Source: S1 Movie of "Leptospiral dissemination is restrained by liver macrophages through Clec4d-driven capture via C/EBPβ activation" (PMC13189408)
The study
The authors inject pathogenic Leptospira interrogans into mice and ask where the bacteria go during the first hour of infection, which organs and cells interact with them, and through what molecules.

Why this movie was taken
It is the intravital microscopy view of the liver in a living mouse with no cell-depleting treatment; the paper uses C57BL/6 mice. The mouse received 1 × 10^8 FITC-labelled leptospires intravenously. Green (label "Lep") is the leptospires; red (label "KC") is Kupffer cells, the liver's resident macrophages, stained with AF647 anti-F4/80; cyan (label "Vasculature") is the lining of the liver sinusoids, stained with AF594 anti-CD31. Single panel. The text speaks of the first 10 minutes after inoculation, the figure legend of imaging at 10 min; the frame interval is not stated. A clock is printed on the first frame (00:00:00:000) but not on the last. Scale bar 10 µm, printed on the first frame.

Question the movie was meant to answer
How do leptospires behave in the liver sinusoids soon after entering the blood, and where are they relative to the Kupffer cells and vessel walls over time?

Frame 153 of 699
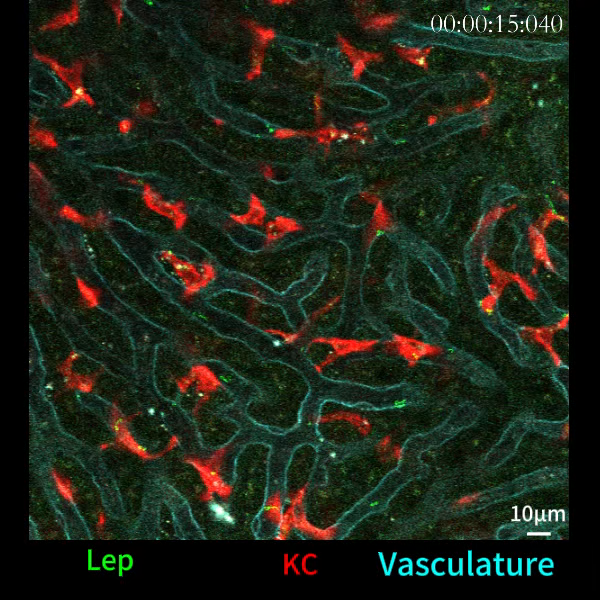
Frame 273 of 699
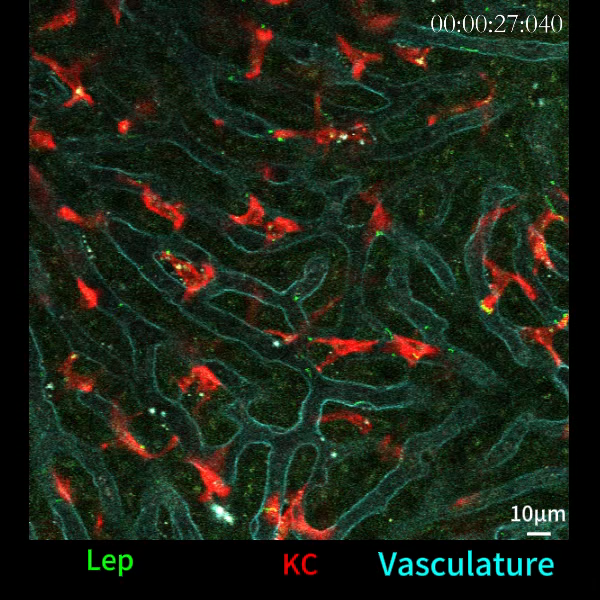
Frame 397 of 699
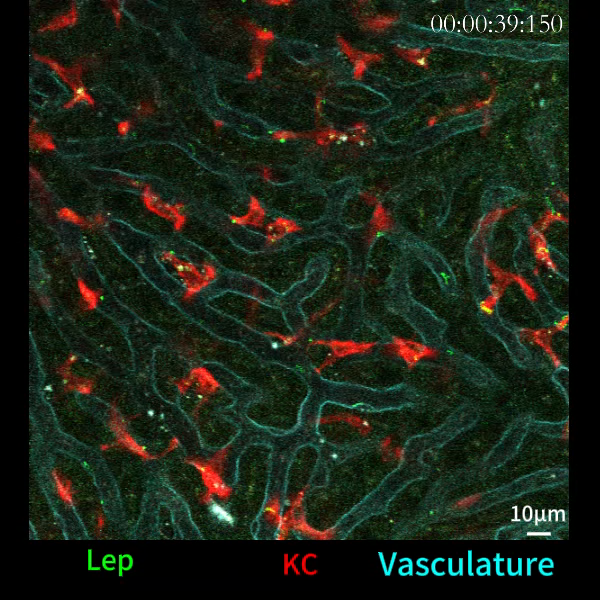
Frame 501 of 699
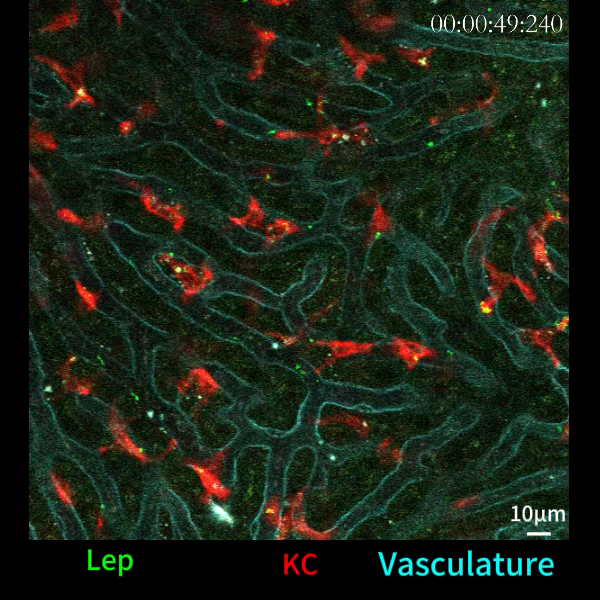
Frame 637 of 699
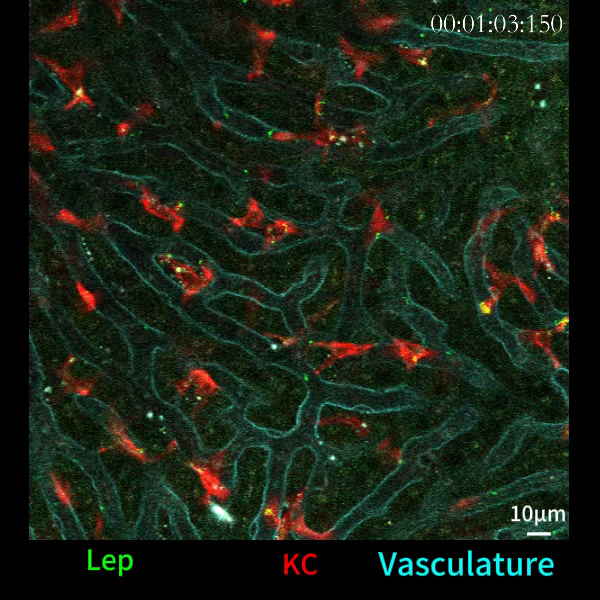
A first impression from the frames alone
Kupffer cells catch a minority of passing leptospires in single abrupt steps and hold them to the end. Seen: FITC spots appear within one image step on F4/80-positive cells (crescent cell from about 5 s, elongated-cell end from 6 s, bottom cluster from 12 s, right-hand tip from 12-16 s) and persist to frame 699, while most other bacteria pass or touch for a second or two. Established: Kupffer cells catch other blood-borne bacteria through complement and scavenger receptors. Inference: capture is an all-or-none tethering step with low probability per contact. Selective capture of a motile spirochaete under flow in a living liver probably bears directly on the paper's question.

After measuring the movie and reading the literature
Liver macrophages stop some passing leptospires and hold them
In one filmed mouse liver, leptospires carried in the blood stopped suddenly on resident macrophages, and 13 of the 19 that stayed longer than 30 seconds were on or within 2 micrometres of those cells, although some bacteria let go after 10 to 25 seconds and a few stayed elsewhere.

Leptospires in the blood are carried through the liver sinusoids past Kupffer cells. The first reader saw some appear suddenly on these cells and stay.

What does not support the stronger claim comes first. A discrete, all-or-none step was tested and not shown: two populations fit dwell times no better than one continuous heavy-tailed distribution (AIC 302.8 and 302.6). The depletion control is mixed: in the clodronate half of S2, 13 of 143 events lasted at least 10 s, and of 8 new persistent spots 4 were granules and 4 green. Release occurs: 6 of 22 Kupffer-cell events that reached 10 s later ended, one plainly visible beside the elongated cell. Receptor block, uptake dyes and motility controls do not exist here.

What is seen is solid for these fields. After removing repeated frames (210 images, 0.33 s apart on the clock) and drift, all four named places gain a spot that was absent and stays to the end. Seven of ten sites examined rise mostly within one image; two take several images and the right-hand tip collects several arrivals. Three further sites brighten gradually. Slender green bodies arrive from the lumen, so the named spots are not old granules.

Long holding favours Kupffer cells. Of 19 events over 30 s, 13 lay within 4 px of the F4/80 mask, which is 15% of the field, 4 lay 4-8 px away and 2 further. Among events stalled for two images, 13 of 38 near and 2 of 46 far lasted 30 s. Escape slows from 0.24/s at 1-2 s to 0.03/s at 10-20 s; beyond 30 s none left in 280 s, though other thresholds show one such event ending (11 of 12, 9 of 9, 7 of 8 still there). The untreated half of S2 agrees: 12 of 90 against 0 of 163 at 10 s. Events share cells and one animal per movie.

Binding, complement and engulfment are inference. The low probability per contact cannot be judged, since most detections are single-image passers.

The paper already states immobilisation near Kupffer cells and plots counts (Figs 2I, 3L); the passages read give no dwell or release. Sudden stopping, partial release and Kupffer-dependent holding were plotted for Cryptococcus (PMC6783440), and Borrelia shows a rare stationary class on skin vessels. What remains new is the organism and its dwell counts. Shortening of held bodies at 3 of 10 sites is a lead only.

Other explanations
1. Granules or drift into focus: for, old granules exist from frame 1 (e.g. 269,151, no step), granules drift in within the clodronate panel (4 of 8 new spots), and some main-movie sites brighten slowly; against, 7 of 10 examined sites rise in one image and arriving green bodies are visible. About 3% for the four named sites; likely for some weaker ones.
2. Mechanical trapping where Kupffer cells narrow the sinusoid: for, 2 events >30 s lie far from Kupffer cells, 4 more lie 4-8 px away, and 13 of 143 clodronate-panel events last >=10 s; against, 9 of 12 far events that reach 10 s later end and the S2 untreated panel has 0 of 163. About 15% as main cause; probably contributes.
3. Gradual strengthening of adhesion, not a distinct step: fits as well as two populations. About 70% relative to a discrete step.
4. Counting artefact: single-image passers inflate the brief class and the 'minority' figure; looser linking (gap 8) gave more intermediate near-cell dwells, with 13 of 29 events >10 s ending. Very likely for the brief class; does not make the long one.

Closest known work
Nearest, PMC6783440 (passages opened): Cryptococcus filmed in mouse liver comes to a sudden stop without rolling, some cells are released, most stops are on Kupffer cells; capture and release probabilities were plotted with clodronate, C3 and CRIg loss. Same: sudden stop, partial release, stable hold needing Kupffer cells. Differs: a large yeast. Left as new: only the organism, a leptospire, and its dwell-time counts.
PMC9342791 (passages opened): Klebsiella immobilised on Kupffer cells in liver, same labels, capture then uptake; bacteria also occasionally seen on walls; no dwell curve.
PMC2542414 (passages opened): the spirochaete Borrelia on mouse skin vessels: 89% transient, 10% dragging, 1% stationary. Same minority-holding pattern; endothelium, not macrophages.
PMC13722319 (passages opened): review stating Kupffer cells capture circulating Borrelia, citing Lee 2010 (PMC5114121, tried, not in the open collection).
PMC8153709 and PMC9310662 (abstracts only): leptospires and macrophages, not under flow.

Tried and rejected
Single-exponential dwell (AIC 346.9) and Weibull (315.5) rejected; biexponential and Lomax not separable. Unmerged tracks broke continuous events, e.g. site 232,350 split into 50.9 s and 13.9 s; merged before the final count. 'Absent after depletion' rejected as too strong. 'Never released' rejected: 6 of 22 near-cell events past 10 s ended. General shortening after capture rejected: 3 of 10 sites.

